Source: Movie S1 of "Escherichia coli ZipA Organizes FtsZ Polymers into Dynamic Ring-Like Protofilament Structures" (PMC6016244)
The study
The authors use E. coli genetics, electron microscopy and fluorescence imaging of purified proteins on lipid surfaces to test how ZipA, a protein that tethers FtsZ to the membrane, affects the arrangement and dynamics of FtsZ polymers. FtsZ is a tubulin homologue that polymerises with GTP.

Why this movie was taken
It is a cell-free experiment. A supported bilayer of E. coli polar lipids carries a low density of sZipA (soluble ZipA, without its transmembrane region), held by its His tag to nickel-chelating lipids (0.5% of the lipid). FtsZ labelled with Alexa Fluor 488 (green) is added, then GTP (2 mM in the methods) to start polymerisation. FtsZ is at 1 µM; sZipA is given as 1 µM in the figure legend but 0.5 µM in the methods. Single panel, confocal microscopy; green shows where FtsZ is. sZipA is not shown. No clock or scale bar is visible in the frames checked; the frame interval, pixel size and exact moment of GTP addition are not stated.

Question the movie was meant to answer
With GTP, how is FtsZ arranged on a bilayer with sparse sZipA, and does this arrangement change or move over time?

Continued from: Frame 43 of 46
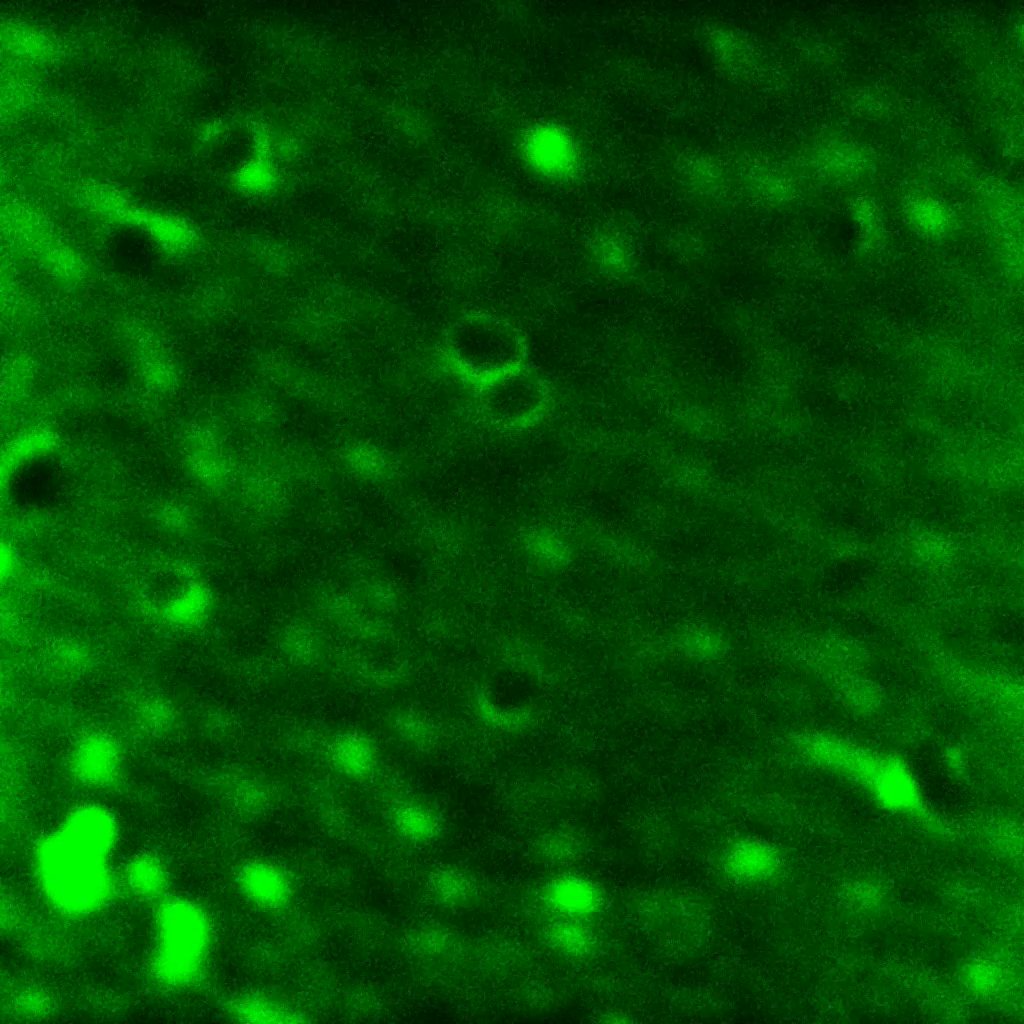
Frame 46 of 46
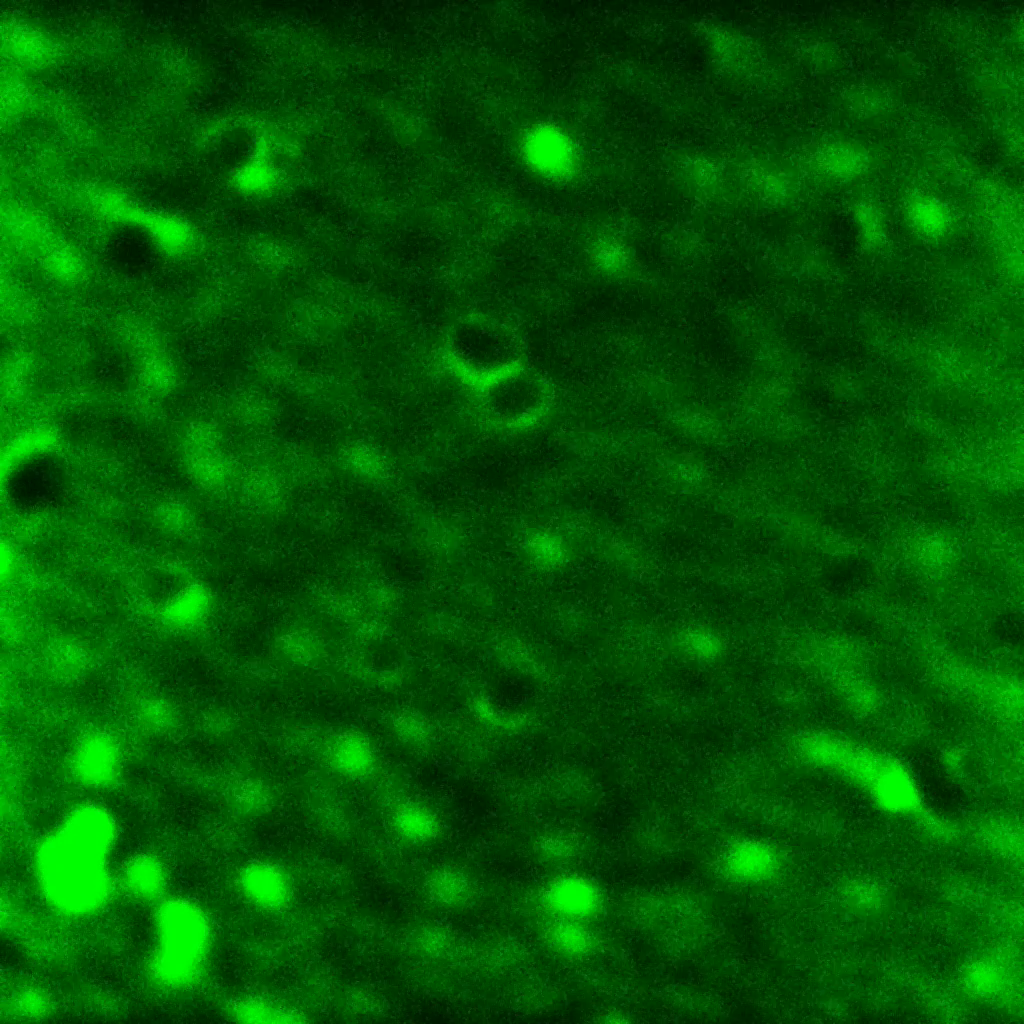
FtsZ on the flat bilayer makes another step upward, gaining about an eighth in only three frames, while the dark cores stay unchanged. The surface has roughly doubled in signal since the start, more toward the sides of the field than in its middle. The rings and strands still stand apart in this layer with no distinct bundle network joining them. The touching pair keeps its FtsZ-rich contact, the bent strand and its node hold nearly steady, and the uppermost ring on the left shows a thin upper-left arc, a small fluctuation in a weakly labelled rim.

Over the whole movie, FtsZ collects on sparse sZipA as a diffuse, streaky layer, while the sharp rings present from the start mostly hold or gain label at first and later open and fade. Curved filaments exchanging subunits could explain the rings, but FtsZ-coated vesicles fit better where a dark core survives its rim. The absence of circulating segments does not exclude treadmilling: filaments lie below the resolution limit, dense uniform labelling hides balanced turnover, and rotation could be faster than the unknown frame interval. Without a no-GTP comparison, neither the recruitment nor the remodelling can be assigned to GTP binding or hydrolysis.

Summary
FtsZ polymerises head to tail when it binds GTP, and here sparse sZipA can hold the polymers on the bilayer. At frame 1, FtsZ already marks scattered clumps and about a dozen small closed rings, and the bilayer between them is as dark as the ring centres. The main change is recruitment: diffuse, streaky FtsZ signal on the bilayer roughly doubles from frame 1 to 46. It rises steadily at first, steps up around frames 18 to 20, holds from about frame 21 to 37, and steps up again after frame 43. The dark ring centres stay constant throughout, so this is not a change of display brightness, although focus settling toward the bilayer could contribute.

Most major rings keep their places, and most rims hold or gain label until about frame 25. Between frames 25 and 37 several open into arcs and dim by roughly a tenth, and the oval ring at right leaves only a dark core. FtsZ bridges the gap between a short rod and the elongated ring from about frame 19, and the contact grows into a bright node that is nearly steady by frame 46. No time in seconds can be given.

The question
The movie answers the question partly. FtsZ on sparse sZipA appears as a growing diffuse layer around separate rings, arcs and clumps, without an extensive network of distinct bundles. The arrangement changes: the layer fills in, rims open and fade, and a node grows. Directional movement is not shown. No segment circulates on the rings, and the texture of the layer changes slowly without any net flow; faint, slow or very fast rotation, or small swirls in the layer, could be missed. In the paper's GMPcPP movie, also on low-density sZipA, closed rings are likewise present in the first frame, and a coarser texture of spots and short, curved strands develops later around them. The sharp rings here therefore probably include FtsZ-coated vesicles that were there before assembly, and the polymers formed during the movie more likely lie in the layer. Unknown GTP timing and frame interval, and no control without GTP or with dense sZipA, prevent assigning the changes to GTP or ZipA density.

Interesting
1. Dark cores keep the same low signal while the bilayer around them doubles, and some outlast their rims (left edge and oval ring at right, frames 25 to 46). They are probably vesicle footprints or bilayer gaps that exclude FtsZ. Moderately confident; test with a lipid dye, a soluble dye that reveals vesicle lumens, and z-stacks.

2. The bilayer gains FtsZ in steps. The gain begins while most rims are also gaining FtsZ, and the bilayer is steady when the rims dim most, so recruitment from solution is likelier than transfer from the rims. The rise is clear, its cause uncertain. TIRF at fixed focus, with and without GTP or sZipA, would test binding; photobleaching recovery on rims and flat bilayer would compare exchange.

3. With GTP the layer stays smooth as it fills, whereas with GMPcPP the texture becomes coarser and higher in contrast. Slow hydrolysis may let filaments lengthen and bundle, while GTP turnover keeps them short. Low confidence, because the two movies differ in field and sampling; matched imaging and a GTPase-deficient FtsZ would test it.

4. FtsZ gathers at the junction of rod and elongated ring (frames 19 to 46), while the contact between the paired rings stays enriched but dims. Contacts may promote lateral bundling, or two coated membranes may simply overlap. Low confidence in bundling. Two-colour FtsZ and lipid imaging with correlative electron microscopy would help distinguish these.

